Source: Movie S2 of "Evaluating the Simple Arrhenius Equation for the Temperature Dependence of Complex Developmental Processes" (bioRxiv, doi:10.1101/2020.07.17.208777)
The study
The authors film fruit fly (Drosophila melanogaster) and frog (Xenopus laevis) embryos in carefully controlled temperature environments, score when each embryo reaches a set of visible developmental events, and test how well the simple Arrhenius equation describes the effect of temperature on the time between events.

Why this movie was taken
It is an example of the frog recordings used for scoring. The paper says embryos were filmed from shortly after fertilization until the onset of movement; how far this file runs within that span is not stated. It is a single colour view of whole living embryos, with one embryo in the centre and parts of neighbours at the edges. No fluorescent marker or treatment is mentioned, so the colours appear to be those of the embryos themselves. The yellow label gives absolute time in minutes (0.0 to 1497.2, about 25 h) and temperature (24.3 °C in the first and last frames). Many frames in the file are repeats. No scale bar is seen, and the frame interval is not stated.

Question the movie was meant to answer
Which changes in the embryo's outward appearance can be scored reproducibly, and at what times do they occur at this temperature?

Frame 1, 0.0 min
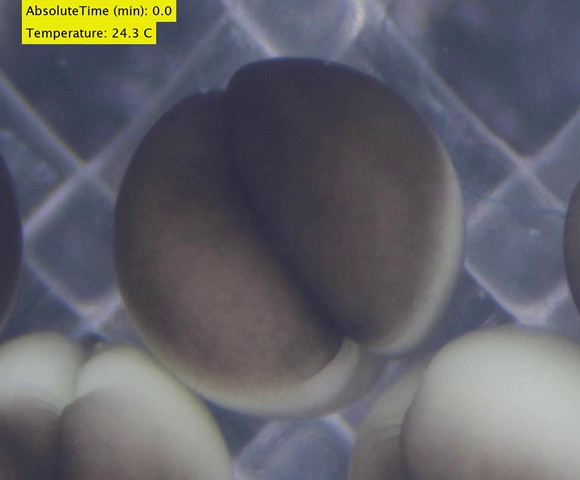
The embryo is a frog egg early in cleavage, at the two-cell stage: one deep furrow crosses its animal hemisphere and splits it into two large blastomeres, each bulging beside the groove. Contrast comes from the egg's own materials. Melanin granules in the animal cortex darken one hemisphere, while the yolk-rich vegetal side is pale and shows as a rim here. The furrow notches the embryo's outline at both ends and reaches this rim, so ingression is well under way, although surface views cannot show whether the cells have fully separated. The neighbours lie tilted with more vegetal surface exposed, and at least one is also furrowed, fitting fertilization at about the same time.

In Xenopus generally, first cleavage comes about 75 to 90 minutes after fertilization at similar temperatures, so clock zero is probably not fertilization. Early divisions run on maternal stores: a Cdk1–cyclin B oscillator drives rapid, nearly synchronous cycles with little growth, microtubule asters position each furrow, and actomyosin plus added membrane deepen it. Later come zygotic transcription, gastrulation and neurulation.

The experiment times visible milestones at a held temperature, here 24.3 °C, to ask whether intervals built from many coupled reactions still scale with temperature like one Arrhenius process.

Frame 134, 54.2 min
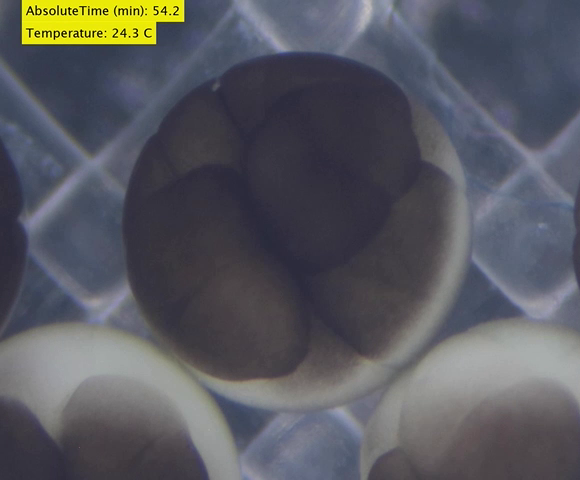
The embryo passes through second and third cleavage and is probably entering the fourth, partitioning the egg with little change in overall size. A second furrow, crossing the first, has made four blastomeres by 12.2 min. Little new furrowing follows until the third cleavage, scored at 30.2 min. Within about 3 min, its furrows separate darker animal cells from paler-edged vegetal cells. By 54.2 min, faint new creases cross several blastomeres, suggesting fourth-cleavage furrows.

These pauses and bursts fit the Cdk1–cyclin B oscillator: furrowing follows chromosome separation as Cdk1 activity falls, so a roughly 20–25 min spacing is a surface readout of the clock. The third furrow runs roughly parallel to the equator. In *Xenopus* generally, spindles follow each cell's long axis, and yolk displaces this division toward the animal pole, leaving smaller animal cells. Neighbours also acquire animal–vegetal boundaries within minutes, supporting near-matched fertilization and making furrow onset a sharp event to score.

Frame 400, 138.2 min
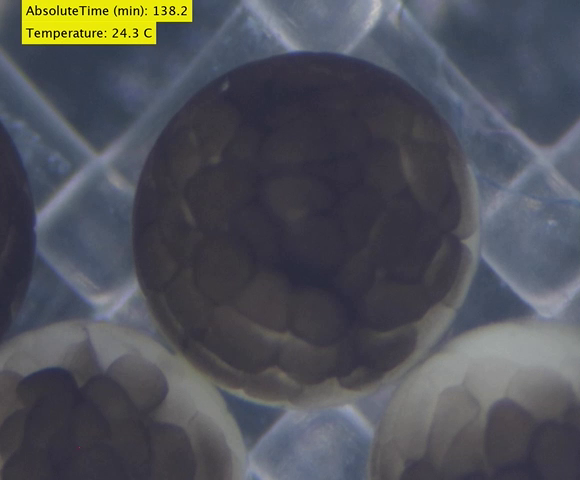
The embryo completes its fourth cleavage and runs through the fifth, sixth and seventh, turning a few large blastomeres into a mosaic of many small ones while its outline barely grows. The authors score these at 54.7, 78.2, 100.7 and 123.7 min. Counting from the third at 30.2 min, successive cycles last 24.5, 23.5, 22.5 and 23.0 min, so the clock has not slowed. The 54.7 min score also confirms that the creases at 54.2 min were the fourth cleavage. Division comes in pulses: the surface changes little from 84 to 96 min, sixth furrows start at about 100 min, and many cells have visibly split by 108 min.

Pale strips between some daughters, clearest at 66 min and again now, are probably new, melanin-free membrane added as furrows deepen. In the tilted neighbours, pale vegetal blastomeres are dividing too but mostly stay larger than the dark animal cells, consistent with yolk displacing and slowing furrows. In *Xenopus* generally, this pace lasts until about the twelfth cleavage, near the mid-blastula transition [PMC3994770].

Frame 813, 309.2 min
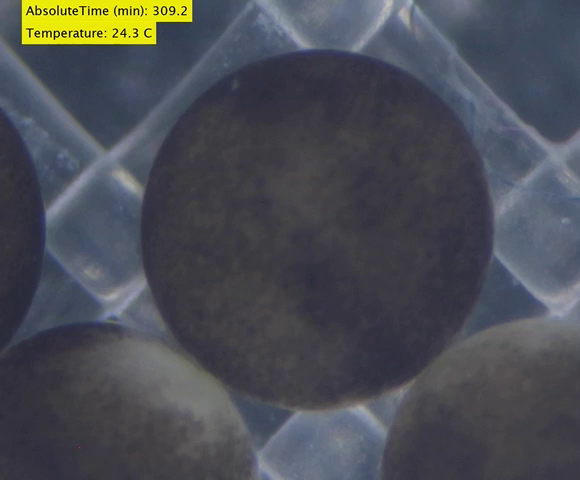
The embryo divides its way from roughly a hundred large cells to a fine-grained blastula, probably late blastula by now. The authors still score the eighth, ninth and tenth cleavages, at 145.2, 167.7 and 191.7 min. These cycles last 21.5, 22.5 and 24.0 min, so the maternal oscillator keeps its pace through the tenth, and the last small lengthening is too slight to call a slowdown. Individual blastomeres are traceable to about 190 min, faint by 204 min, and only a speckle at 240 min that smooths further by 309 min.

Extrapolating this rhythm puts the twelfth cleavage near 240 min, so the mid-blastula transition, when *Xenopus* cycles lengthen and zygotic transcription rises [PMC3994770], probably falls in this interval. Unresolved cells hide any slowing, so cleavage stops being a scorable clock after the tenth.

Darker surface also replaces most of the pale rim, and pigmented territory expands in the tilted neighbours. This fits early epiboly, in which the animal cap thins and spreads vegetally. The central embryo's pigment patches stay roughly in place, arguing against large rotation, though slight tilting could contribute and the neighbours may have rolled. No blastopore is visible, though this mainly animal view could miss it.

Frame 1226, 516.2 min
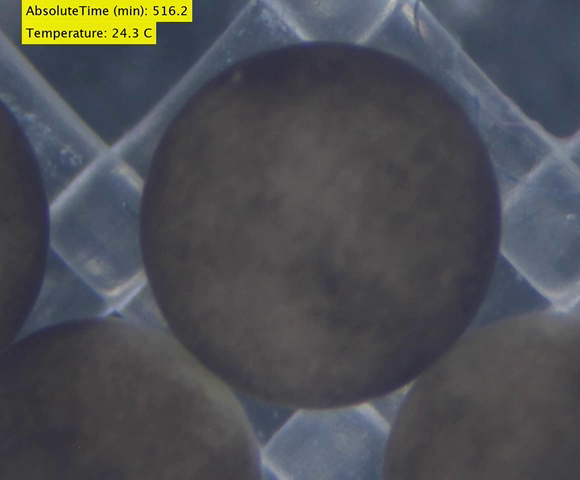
The embryo's animal ectoderm spreads by epiboly, probably as it passes from late blastula toward gastrulation, while any internalization stays out of view. Pigment marks on the visible surface move apart by about 15% between 309 and 516 min, along both axes, although the outline widens by only about 2%. The sheet is therefore expanding over a nearly constant body. Most of this spreading comes after about 410 min. It is fastest near 445–490 min, at roughly 2–3% per 15 min, and has almost stopped by 516 min.

The surface also pales, most clearly after about 414 min, and the last thin pale rim is lost, as expected if spreading cells dilute their melanin. The pigment pattern drifts sideways by about a twentieth of the embryo's diameter, so a slight tilt is superimposed, but tilting cannot stretch the pattern in both directions. The lower-left neighbour's pale vegetal area shrinks to a narrow edge, as expected if pigmented ectoderm is advancing, though rolling could contribute.

In *Xenopus* generally, radial intercalation of deep cells thins the blastocoel roof between about stages 8 and 11 [PMC4865533], while bottle cells and involuting mesoderm form the blastopore vegetally. No blastopore lip is visible here, so gastrulation is inferred only from timing, and this gradual spreading offers no sharp scoring event.

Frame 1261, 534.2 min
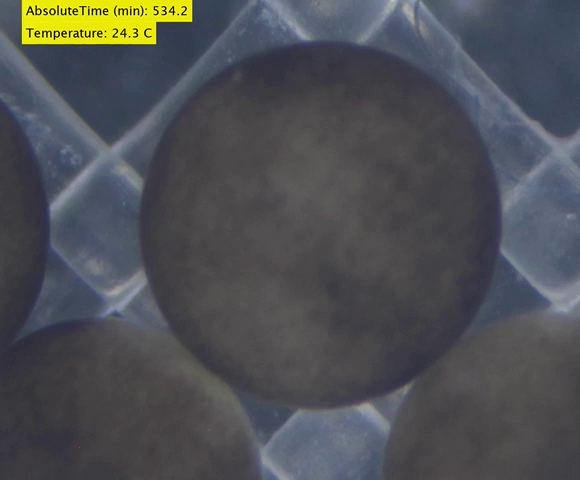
The embryo shows no clear new surface event over these 18 min: its outline stays round and about the same size, and the mottled pigment patches hold their places. The ectoderm is therefore neither rolling nor shearing visibly in this view, and any continued epiboly is too slow to separate from small brightness fluctuations. The lower-left neighbour still has its narrow pale vegetal edge, with no measurable advance of the pigmented sheet across it.

This quiet surface does not mean that morphogenesis has paused. If gastrulation is under way, as timing suggests, mesoderm and endoderm are probably moving inward on the hidden vegetal side while the animal ectoderm spreads gradually. No blastopore, neural plate or fold is visible, so the frames cannot confirm the stage, and this stretch offers no landmark to score.

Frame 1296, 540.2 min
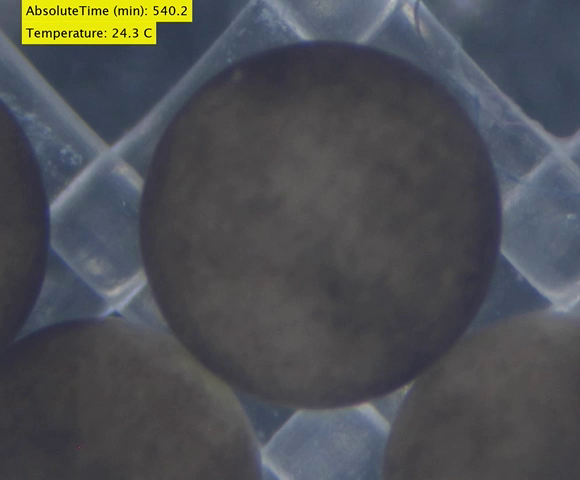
The embryo has reached what the authors score as the beginning of gastrulation, at 537.2 min, and their arrows point from the middle of the visible animal ectoderm toward its margin. They apparently mark outward movement of the sheet, as expected if ectoderm is covering the surface while vegetal tissue moves inside. The pixels around the score do not show such a movement starting: between 534 and 540 min the pigment marks separate by no more than about 0.5% and the outline is unchanged. Clear outward spreading came earlier, mostly between about 410 and 500 min, and had nearly stalled by 516–534 min. The score therefore follows a long phase of epiboly, and the authors probably judged it from motion over a longer stretch or from a cue not resolved here.

In *Xenopus* generally, the dorsal blastopore lip appears about 9–10 h after fertilization at similar temperatures. Adding the probable 75–90 min or more before clock zero puts this score slightly later, at roughly 10–10.5 h, so internalization may already have begun on the hidden vegetal side. Whatever the cue, it is surface movement rather than a visible lip.

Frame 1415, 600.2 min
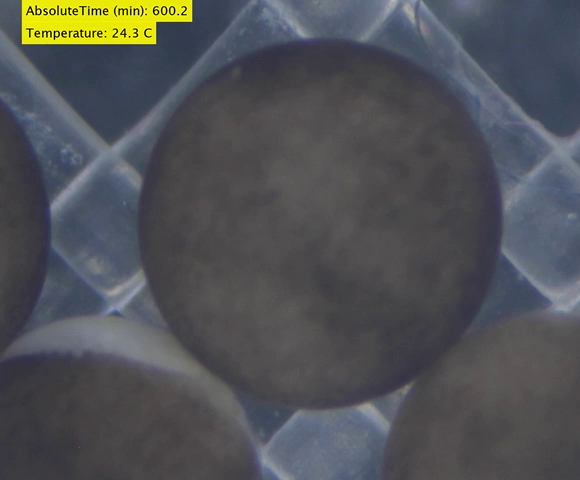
The lower-left neighbour abruptly exposes pale, yolk-rich tissue at one edge, and this is not a simple roll. Nothing pale shows there at 591 min; by 597 min a thin crescent has appeared, and by 600 min it is broad, while the outline stays in place. Pigment marks in its dark ectoderm drift only slowly away from that edge from about 565 min. Between 597 and 600 min the dark–pale border moves roughly 17–23 pixels near its middle while marks ahead of it move only about 2–5. In a rigid roll, surface nearer the middle of the disc should move at least as fast as surface near its rim. The border is therefore overtaking the ectoderm.

Either yolk-rich cells are sliding out over the pigmented sheet, as in exogastrulation or a rupture, or the sheet's edge is pulling back and crumpling. Epiboly runs the other way and cannot explain it. The dark, scalloped edge need not be a blastopore lip.

The central embryo shows nothing comparable. Its surface pattern drifts by about 2% of its diameter, opposite to its drift before 516 min, expands by only a few percent, and its outline grows by less than 1%. This fits slow ectodermal spreading with slight tilting, and internalization stays hidden.

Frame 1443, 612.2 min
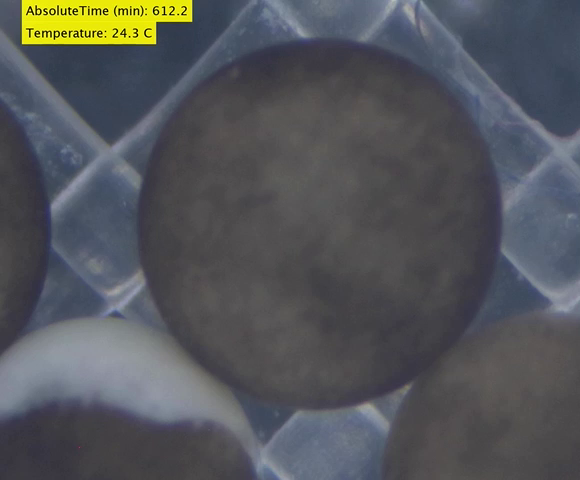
The lower-left neighbour's pale tissue keeps advancing across its pigmented ectoderm. The band's depth more than doubles over 12 min near its middle while the outline stays put. The border moves by about 5% of an embryo diameter in the first 3 min and then about 3% per 3 min, so it slows. Pigment marks ahead of it move several times more slowly and are lost as the border reaches them. The ectoderm is thus being covered or gathered up, not carried along by a turning ball.

This fits yolk-rich endoderm spilling over the outside, or an ectodermal edge recoiling after it has lost its attachment or torn. A slow turn of the whole embryo can only be a minor part, and settling under gravity alone would move border and marks together.

The border now bulges into the yolk centrally and dips on either side, with ragged streaks but no clear groove. That makes an organized blastopore lip less likely than an irregular tissue edge. The central embryo and other neighbours show no comparable event, so this is a fault in one embryo rather than a stage-linked movement shared by the group.

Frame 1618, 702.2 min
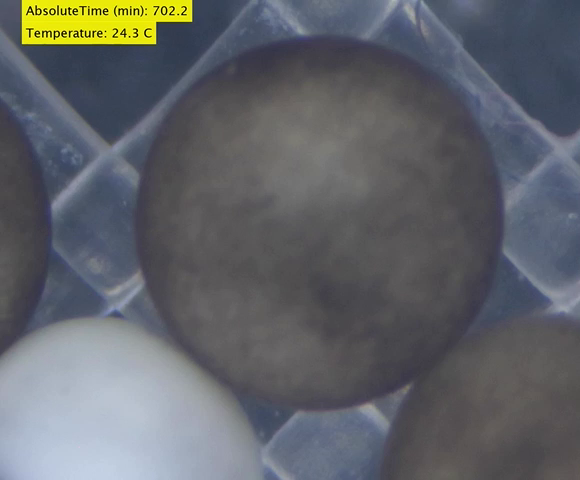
The central embryo is probably in mid-to-late gastrulation, its animal ectoderm still spreading. A pale area grows gradually brighter on one side of its surface, while the main dark patch stays nearly put and the outline widens by about 1–2%. Surface marks separate by a few percent, mainly along one axis. This fits local thinning and dilution of melanin, perhaps with fluid uptake, but no blastopore or neural plate confirms the stage.

The lower-left neighbour now looks clearly abnormal. Its sharp pigment border leaves view by about 642 min; a blurred dusky patch remains among the yolk, then fades, and by 687 min all visible surface is pale and smooth. In *Xenopus* generally, ectoderm at this age has covered most of the yolk, leaving a shrinking yolk plug. A pale face this broad, reached by a border that overran nearly stationary ectoderm, suggests that epiboly has failed or been undone, by exogastrulation, by retraction of the ectoderm, or by cell breakdown that lets yolk cover pigment. The outline stays intact, so death cannot be confirmed.

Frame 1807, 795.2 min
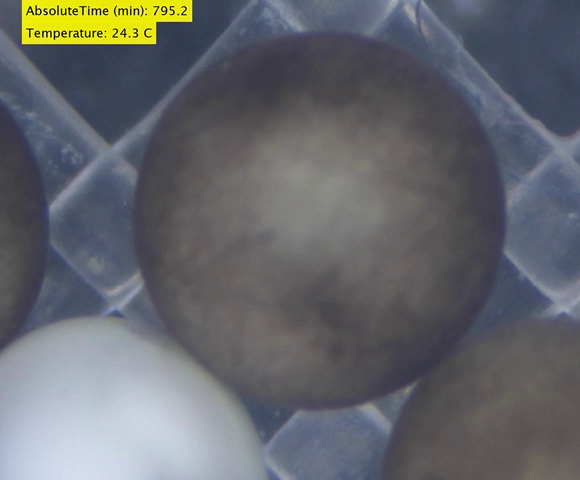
The central embryo's ectoderm is slowly turning or sliding as a sheet, probably as gastrulation ends. Between 702 and 795 min, the pale area brightens and drifts from off-centre to near the middle. A small dark streak beside it moves the same way by nearly a tenth of the embryo's diameter, and the main dark patch shifts less. Darker ectoderm enters behind them from the opposite margin, most clearly after about 760 min.

This shared, gradual drift suggests the embryo is tilting, perhaps as the archenteron expands and displaces the blastocoel. Unequal displacement leaves room for ectodermal shear. My earlier explanation of the pale area as local thinning is therefore incomplete, though its brightening still allows for melanin dilution.

In *Xenopus* generally, this age is near blastopore closure and early neural plate formation, but neither is visible here. The lower-left neighbour stays almost wholly pale and gains a faint surface irregularity near its edge, supporting abnormal development without proving death.

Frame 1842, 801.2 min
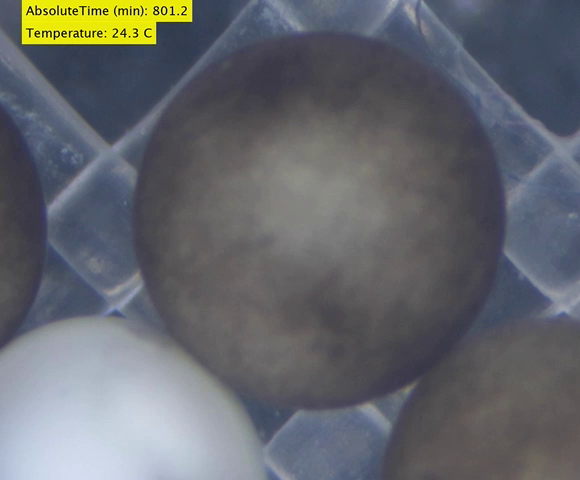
The embryo has reached what the authors score as the end of gastrulation, at 797.7 min, about 260 min after the scored start. Their three arrows point inward around the main dark ectodermal patch, each ending at a short bar, whereas the starting arrows pointed outward. They probably mark a surface sheet that has drawn in toward this patch and is taken to have stopped.

No arrest is visible over these 6 min. The pale ectoderm and pigment marks keep drifting toward the patch by about 1% of the embryo's diameter, at roughly the pace of the preceding 20 min. The inward part of the authors' reading has some support: since about 720 min the tissue between the pale area and the patch has been shortening by roughly 3–5% per 15 min along the direction of drift. Tilting would also foreshorten marks nearing the margin, however, so convergence and whole-embryo turning cannot be separated here.

In *Xenopus* generally, gastrulation takes roughly 5 h at slightly cooler temperatures and ends as the blastopore closes and neural plate formation begins. Neither is visible, so the dark patch cannot be called a blastopore.

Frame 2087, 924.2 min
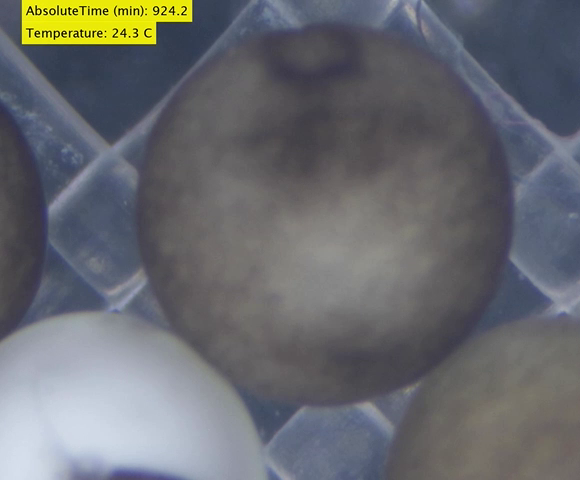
The central embryo is probably entering neurulation, with the front of its neural plate turning into view. Dark pigment at the margin becomes distinct by about 882 min, then forms a broad arc around a lighter centre by 903–924 min. This fits the anterior neural fold, where columnar cells constrict their apices and concentrate melanin. The tissue inside is not pale yolk, and the arc spans about a quarter of the embryo, so a late blastopore is less likely.

The embryo also turns steadily: the pale ectoderm shifts by about a fifth of its diameter, and the dark patches on either side move the same way. The main dark patch now moves too, so whole-embryo rotation deserves more weight than ectodermal shear. Turning partly explains the arc's appearance, but its later sharpening suggests real folding.

The lower-left neighbour develops a crease by 861 min and a widening, sharp-edged dark area. Pigmented tissue beside exposed yolk could reflect exogastrulation, but a fissure is also possible; death remains unproven.

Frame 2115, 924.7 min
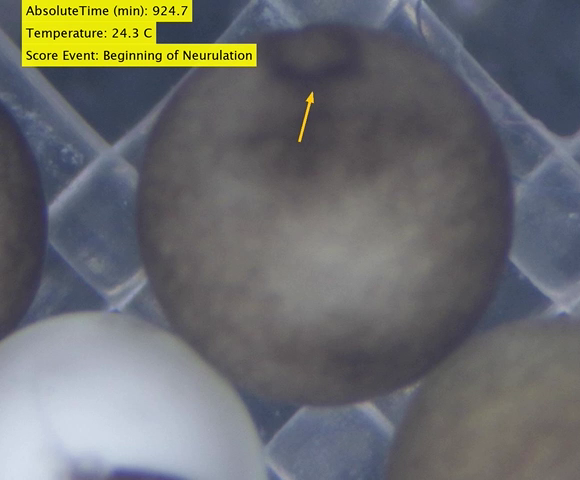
The embryo has reached what the authors score as the beginning of neurulation, at 924.7 min, about 127 min after their end of gastrulation. Their arrow points to the dark arc near the embryo's margin, supporting my reading of it as the anterior neural fold and further weakening the late-blastopore alternative. The arc, pigment patches and outline are unchanged over this half minute, so the score marks a feature that had been sharpening for roughly 40 min.

In *Xenopus* generally, early neural folds appear about 15–17 h after fertilization at similar temperatures. Adding the probable delay before clock zero gives roughly 16.5–17 h, a reasonable match. Underneath, actomyosin is probably narrowing the apices of neural plate cells and concentrating their melanin, while convergent extension narrows and lengthens the plate. Because the embryo turned this region into view, folding may have begun earlier, so orientation could add scatter to this milestone.

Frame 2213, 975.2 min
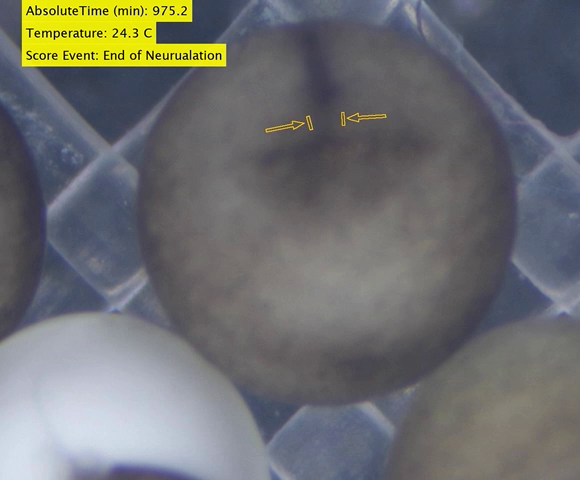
The embryo closes the front of its neural tube over about 50 min, reaching the authors' scored end of neurulation at 975.2 min. The dark folds narrow steadily from an arc about a quarter of the embryo wide to a small ring by 948 min. Their lighter centre becomes a slit by 957 min, and by 966 min the two sides meet in one dark midline seam, which then thins slightly.

Probably, apical constriction bends the plate while convergent extension and medially pushed epidermis bring the folds together. Surface contact does not prove that the tissue beneath has fused.

The ectoderm shifts by about a twentieth of the embryo's diameter, so some rotation continues, but it cannot explain the closing gap. A broad dark band sharpens ahead of the seam, possibly cement-gland primordium.

In *Xenopus* generally, neurulation takes several hours, so the scored start probably caught folding already under way. This confirms my neural-fold reading and rules out a blastopore. The lower-left neighbour shows no clear change.

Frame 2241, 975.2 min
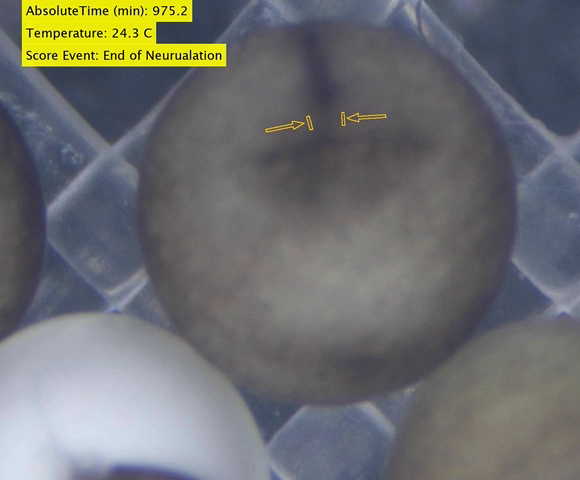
The embryo shows no new change because no developmental time has passed: the clock stays at 975.2 min, so these are repeats of one recorded moment. The closed seam, the broad dark band ahead of it and the pale ectoderm therefore hold their places without telling us whether folding or rotation has stopped.

The held view does show where the authors score closure. Their two arrows converge from either side on the midline just ahead of the seam's front end, so the milestone apparently rests on the anterior folds meeting there. It does not report closure along the hidden trunk, nor whether neural tube and epidermis have separated beneath the surface. The scored interval of about 50 min is thus best read as the time from visible anterior folds to their apparent contact, rather than the full duration of neurulation.

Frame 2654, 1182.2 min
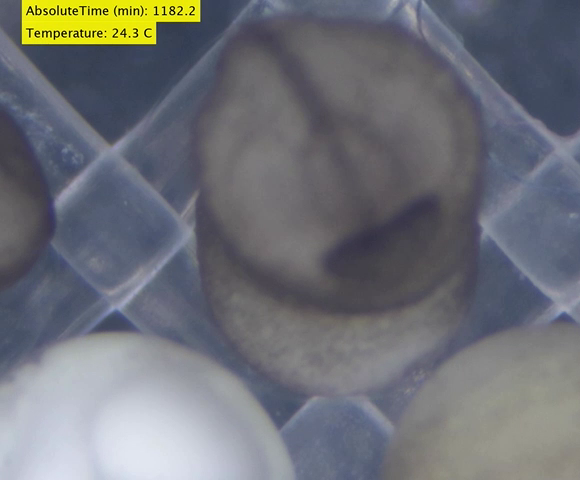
The embryo loses its round shape abruptly, probably because the fluid-filled archenteron collapses, and emerges as an early tailbud with its head standing out. Through 1137 min the outline stays nearly round while the pigmented band ahead of the neural seam sharpens into a crescent, which strengthens my cement-gland suggestion, as its columnar secretory cells concentrate pigment apically.

A groove then appears ventral to the head at about 1140–1149 min. The outline narrows by about a quarter between 1137 and 1161 min and hardly more by 1182 min. Slow convergent extension would not normally narrow a body this fast. In *Xenopus* generally, archenteron fluid is expelled through the blastopore after about stage 20, with or without the vitelline membrane [PMC10182286], and this age is close to that. The earlier slow widening fits fluid being stored. The blastopore is out of view, so expulsion itself is not seen, and turning that brings a narrower face into view could contribute.

The pale lobe beyond the groove is probably yolky belly or curled posterior trunk. Convergent extension of notochord, somites and neural tube probably lengthens the axis underneath. Pale swellings flanking the seam are probably forebrain and optic vesicles.

The left neighbour reshapes too. The lower-left neighbour loses sight of its dark area and develops a ragged edge, suggesting tissue breakdown.

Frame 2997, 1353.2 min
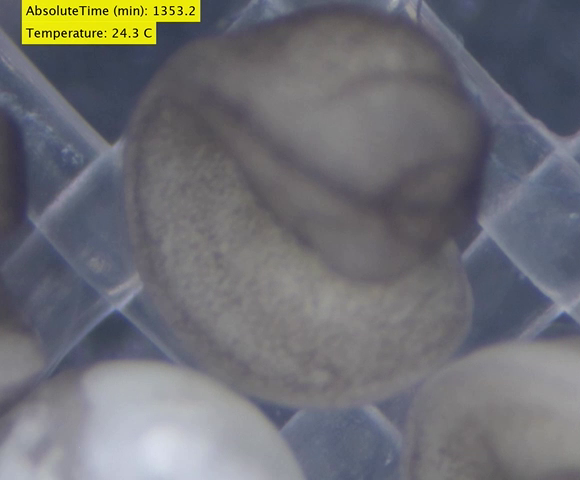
The embryo elongates as a tailbud whose trunk curls around its head, probably because the envelope leaves no room to straighten. Between 1182 and 1269 min turning dominates: the neural seam swings by roughly 30° and the cement gland slides to the margin, almost leaving view by 1353 min. The seam then nearly holds its angle while the trunk keeps broadening, widening the outline by a further tenth or so, and by about a quarter over the whole interval. Growth in length therefore outlasts the turn. The pale lobe is continuous with tissue behind the head, so it is better read as curled, yolky trunk than as belly alone.

Underneath, notochord cells are probably vacuolating and stiffening the axis. The flank's fine speckle may reflect epidermal cell types; in *Xenopus* generally, multiciliated cells beat by this age and can rotate embryos. Curved folds beside the seam outline probable optic vesicles.

The left and lower-right neighbours also reshape. The lower-left one gains an expanding dusky, ragged patch, consistent with breakdown or pigmented tissue rolling into view.

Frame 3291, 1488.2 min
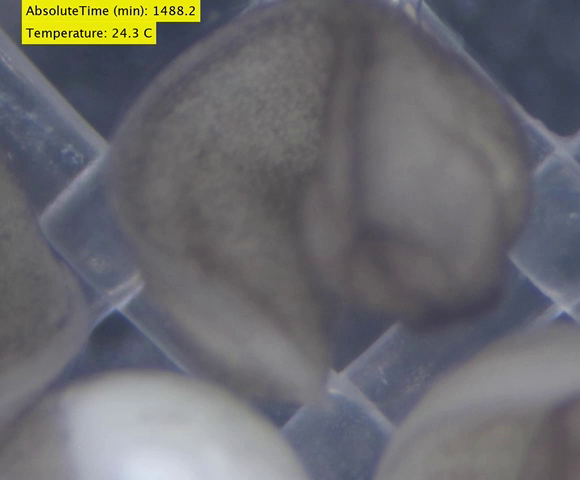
The embryo begins to move itself: the authors score muscular twitching at 1375.2 min, about 400 min after anterior neural closure, and one twitch is caught in the frames. Between 1374.2 and 1375.2 min the trunk just behind the head shifts one way while the head swings the opposite way, bending the body there. By 1377.2 min both have sprung back. Head and trunk move by up to about a twentieth of the embryo's length, while mesh and neighbours stay still, so neither fluid flow nor a knock to the dish explains it. The reversal separates it from the steady turn before and after.

The arrow points to this bend, where the oldest somites should lie, since *Xenopus* somites mature from head to tail. Underneath, myotome cells have probably assembled working sarcomeres and calcium release, perhaps already driven by spinal motor neurons.

The embryo also turns again, so the seam's earlier stable angle was only a pause. The seam swings by nearly 60°, fastest before 1416 min, and the rear trunk separates from the head, opening a gap by 1392 min. Ciliary beating probably contributes to this smooth part. The rear end tapers to a point, and a pale strip widens along it after 1416 min, probably the forming tail and fin.

The left and lower-right neighbours expand in view; the lower-left remains largely pale, with no sign of a normal body axis.

